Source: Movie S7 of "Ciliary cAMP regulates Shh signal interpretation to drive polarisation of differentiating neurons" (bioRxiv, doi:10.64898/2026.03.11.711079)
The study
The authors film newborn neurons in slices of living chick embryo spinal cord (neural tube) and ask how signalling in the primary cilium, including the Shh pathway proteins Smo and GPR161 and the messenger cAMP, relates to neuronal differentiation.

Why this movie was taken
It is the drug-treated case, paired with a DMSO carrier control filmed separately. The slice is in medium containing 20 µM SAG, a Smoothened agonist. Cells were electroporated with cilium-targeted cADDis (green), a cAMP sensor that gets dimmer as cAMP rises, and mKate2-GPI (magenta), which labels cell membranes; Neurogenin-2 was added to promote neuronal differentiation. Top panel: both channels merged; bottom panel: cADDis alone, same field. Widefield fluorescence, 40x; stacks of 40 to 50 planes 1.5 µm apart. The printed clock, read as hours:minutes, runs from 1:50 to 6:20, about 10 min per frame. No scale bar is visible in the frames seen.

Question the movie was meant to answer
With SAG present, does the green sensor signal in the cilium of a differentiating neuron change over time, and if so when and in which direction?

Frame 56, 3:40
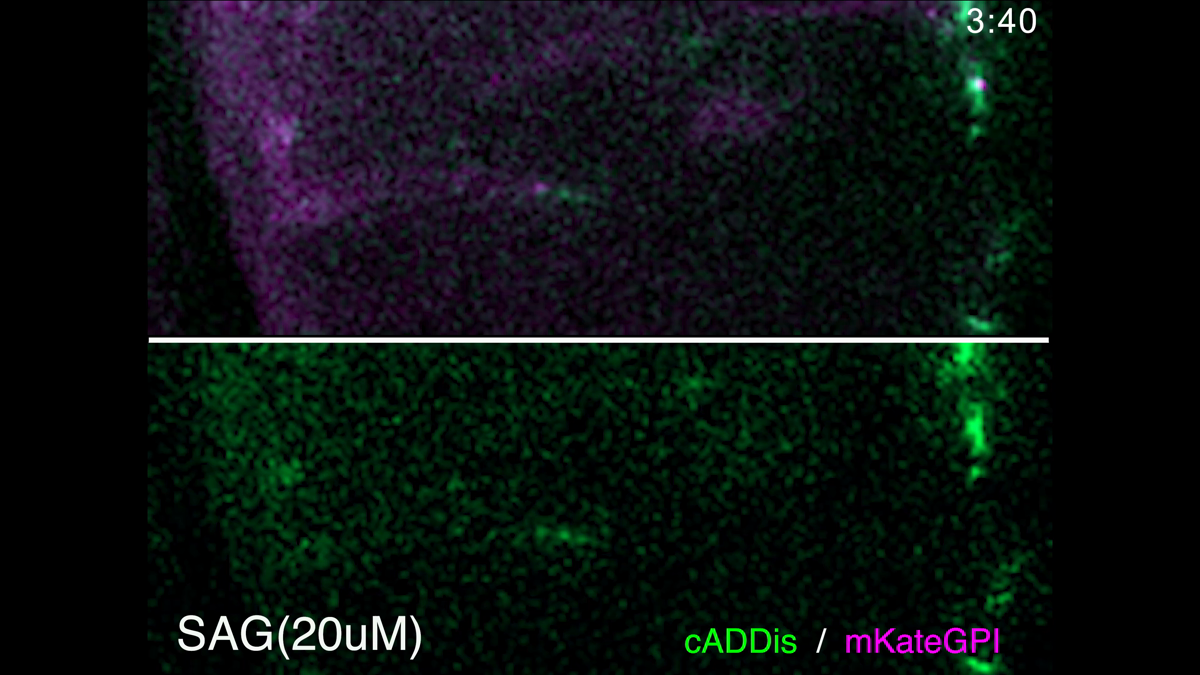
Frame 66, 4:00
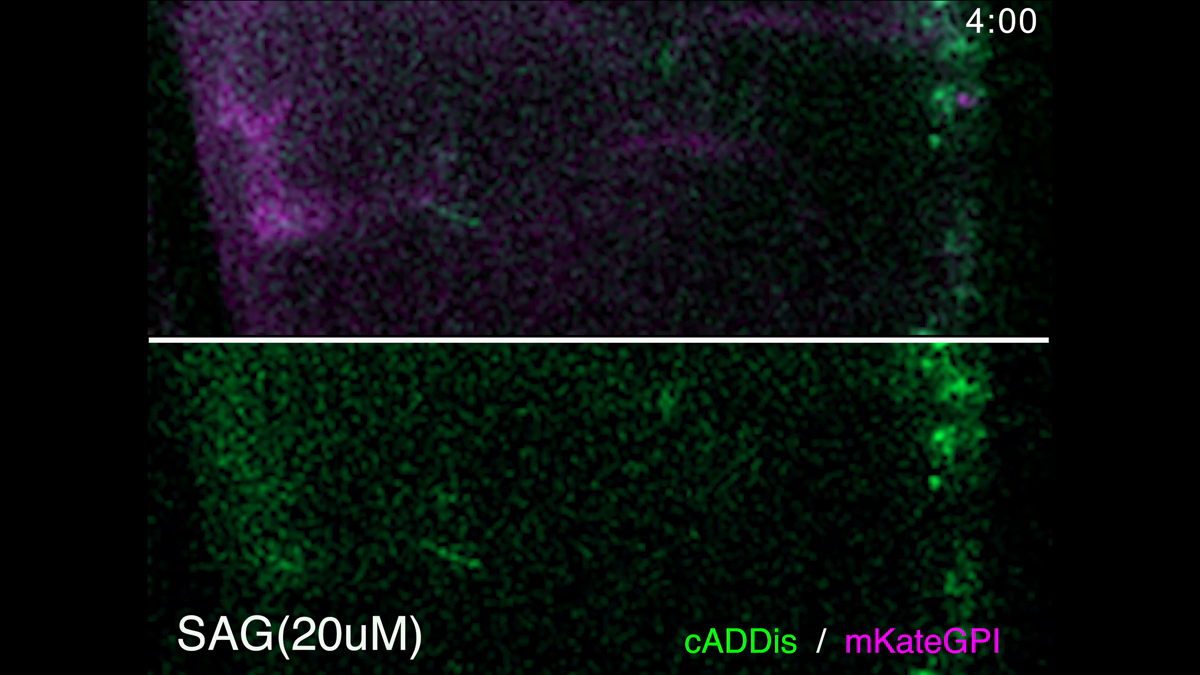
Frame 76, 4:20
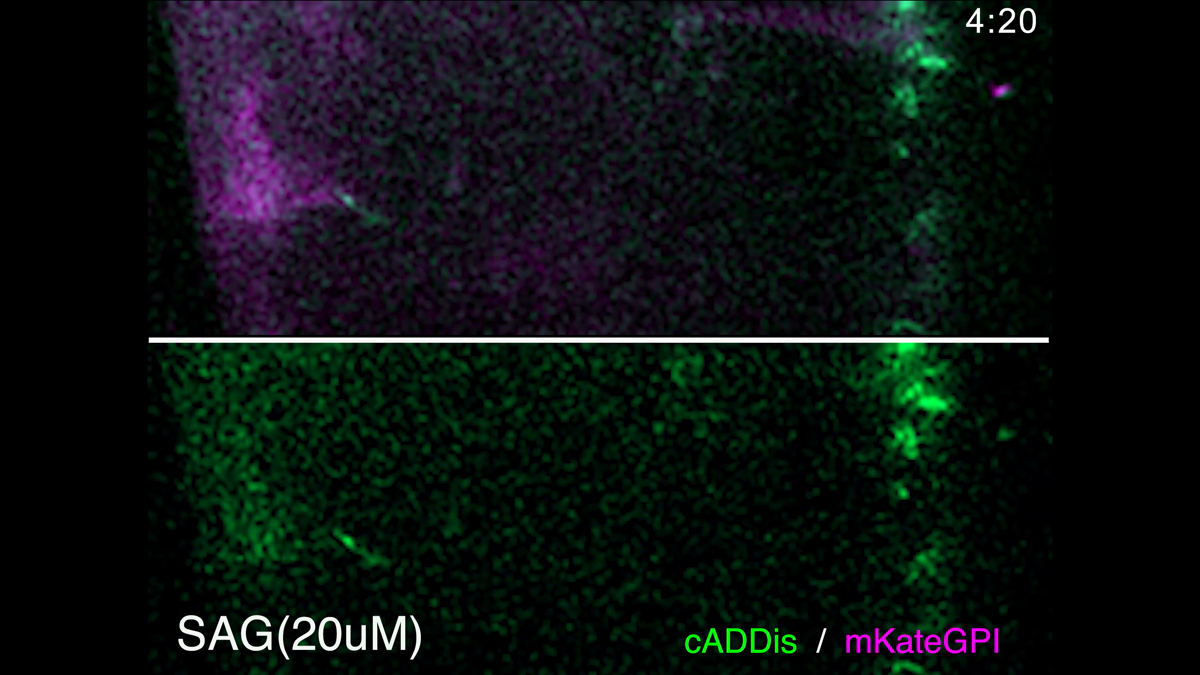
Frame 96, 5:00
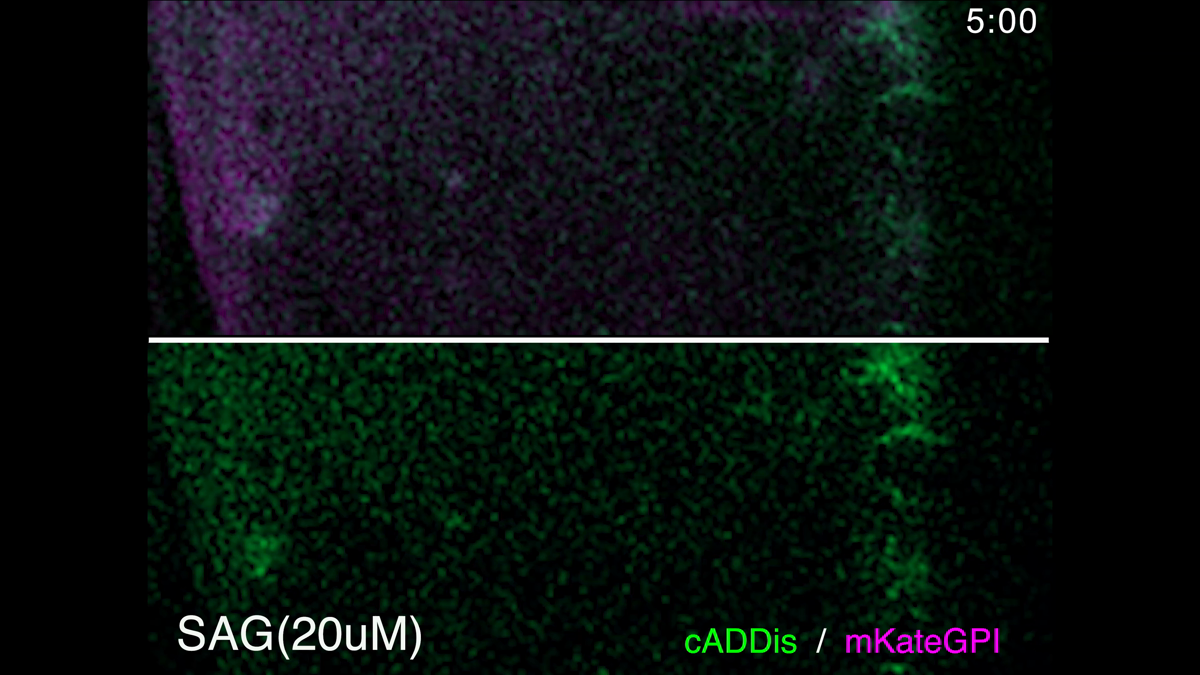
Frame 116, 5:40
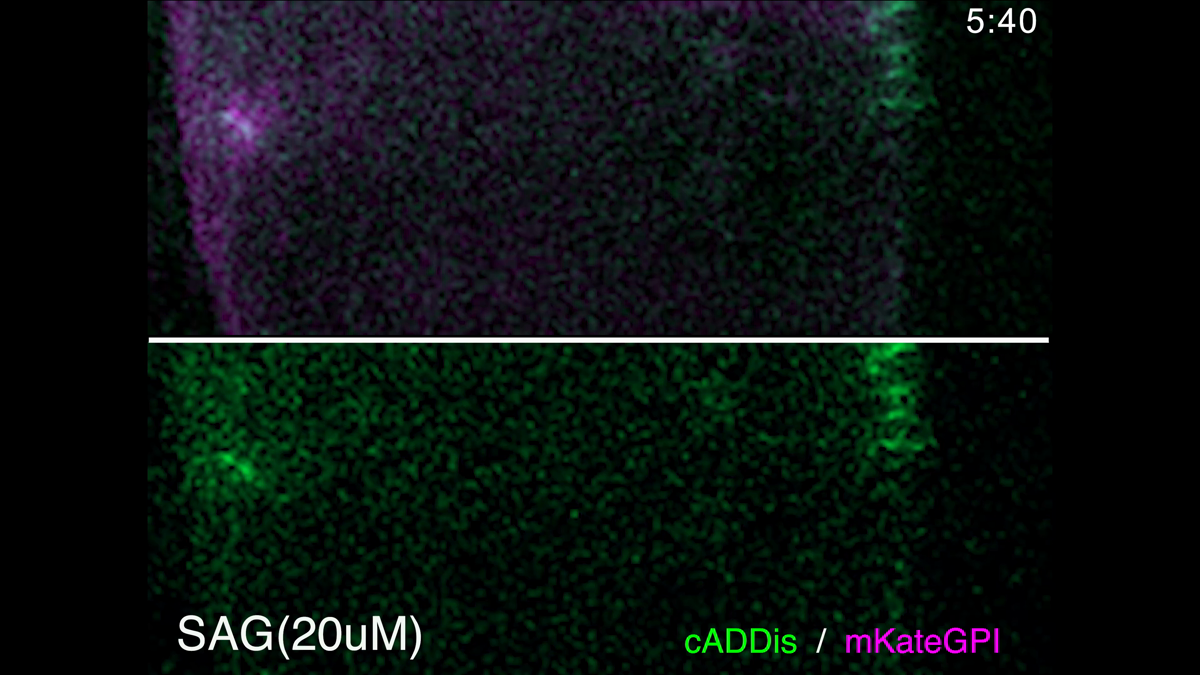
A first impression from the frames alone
The neuron's ciliary cADDis becomes brighter per unit length, first briefly and then for longer at the soma, while ventricular cilia in the same SAG medium fade. Seen: the cilium is dim at 2:10-3:00, bright at 3:10-3:20, dims again, then is locally bright at 4:50, 5:10-5:30 and 5:50-6:10, when it outshines the ventricular cilia and reverses the early ranking. Known: cADDis brightens as cAMP falls, and Smo activation is expected to lower ciliary cAMP. Inference: the neuron's cilium may become competent to respond to SAG only after detachment, with the early peak a first brief response. Against this, the late cilium looks shorter and its summed signal stays within its earlier range, so sensor concentration, tilt or focus could explain much of it.

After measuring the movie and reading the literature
Cilium brightening with SAG has other possible causes
In one newborn neuron treated with the Smoothened activator SAG, the cilium's cAMP sensor gets about twice as bright per unit length, but one untreated neuron brightens even more and the cilium also changes shape, so this single cell does not show a delayed response to the drug.

Tests that failed or are missing: no cAMP-insensitive reference can be recovered, 3D length is unavailable, there is only one SAG cADDis movie, and a constant summed sensor signal was not confirmed. The cause is therefore untested.

Newborn spinal neurons detach from the ventricular surface, retract their apical process and carry a rebuilt cilium to the cell body. In Movie S7, with SAG, the first reader saw the cilium's cAMP sensor brighten while ventricular cilia faded, and proposed that the cilium becomes able to respond only after detachment.

The brightening is real in this one cell. Over 28 unique time points the signal averages 67 until 3:00, 152 at 3:10-3:20, 85 at 3:30-4:10 and 131 at 5:10-6:10, but 5:00 and 6:20 are dim. Ventricular cilia fade, mostly late.

Shape changes too. With a cut-off tied to peak brightness, length falls from 68 to 46 to 36 pixels and runs opposite to intensity (rho -0.78). Synthetic cilia inserted into the same frames show that this cut-off measures length correctly at any brightness. Fixed cut-offs, which take in cell-body signal near the soma, show neither shortening nor the inverse relation, and give a late sum two to three times higher. So packing or tilt is my leading explanation, at 0.45, not a demonstrated one.

The other movies cut both ways. Untreated S1 brightens fivefold in mean and eightfold in sum on its way to the soma, so SAG is not needed. DMSO S6, luciferase S4 and knockdown S5 do not brighten: 1 of 4. S6 does show the ventricular fade and a neuronal cilium outshining the band, so these two features are not specific to SAG. The SAG reading is thus unsupported but not excluded.

The source paper already shows this cell going from dim and long to bright and short (Fig 2D'), SAG averages staying near baseline while DMSO declines (Fig 2D''), and the untreated rise (Fig 1E). Its claim concerns the missing late decline; this movie is compatible, but ends on a dim frame. The authors traced mean green in a single plane; in Fig S1 green alone drifts where the ratio does not.

Regained competence was already proposed in PMC7252506. What is left is apparent shortening in one cell, opposite to elongation reported there. Measuring 3D length and the mCherry ratio without mKate2 in aligned SAG and DMSO neurons would settle it.

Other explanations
1. Sensor loading or cilium regrowth independent of SAG, 0.25. For: untreated S1 rises about fivefold in mean and eightfold in sum, also in Fig 1E; fixed cut-offs allow a rise in S7's sum. Against: absent in S4 and S6; S7 looks shorter, not longer, at the 35% cut-off. 
2. A real fall of ciliary cAMP, SAG-dependent or not, 0.2 in total; the first reader's SAG competence window about 0.1. For: right sign for cADDis; 2 of 3 movies with neither SAG nor GPR161 knockdown (S4, S6) do not brighten; ciliary Smo returns mid-retraction; SAG and DMSO group areas differ, p=0.0213. Against: S1 brightens without SAG; mean SAG curve stays about 0.9-1.2 and dips at 150 min; SAG was present from the start of imaging, so onset of responsiveness was not probed; ventricular fade also occurs in DMSO. 
3. Focus or display scaling alone, 0.1. For: single-frame flicker. Against: stable mid-tissue noise, about 5-6, and sustained dim and bright stages. 
The merged red channel cannot decide: mKate2-GPI overlaps; green-red rho 0.48 overall, not significant within the early (0.20) or late (0.47) segment.

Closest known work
Nearest opened paper: PMC7252506 (passages), same chick system. Ciliary Smo is lost in proximal cells and restored mid-retraction with trafficking, and the authors already propose regained competence; no cAMP sensor. It reports elongation of the Arl13b particle (0.99 to 1.29 µm, fixed tissue), opposite to the apparent shortening here. Left as new: at most that shortening in one SAG cell. 
PMC13281347 (passages): ciliary PKA sensor, no change with SAG in NIH3T3 cells; notes conflicting reports on ciliary cAMP. 
PMC13289941 (abstract; opened in a check, only references matched): abstract says SAG inhibits ciliary PKA. 
PMC7017137 (not opened): review of GPR161 and ciliary cAMP.

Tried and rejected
Dropped after re-check: 'controls are decisive' (only 1 of 3 movies without SAG or knockdown brightens) and 'summed signal is unchanged' (fails at fixed cut-offs). Withdrawn: my earlier concern that the 35% relative cut-off builds in the length-brightness relation (synthetic cilia show it does not; only 5-9 insertions per soma condition). Repeated frames collapsed to 28 points. Red reference unusable. Fixed box sum fails at the soma. First segmentation picked up specks and was replaced. S6 blank estimates at u4-u5 are inflated by the cilium itself.

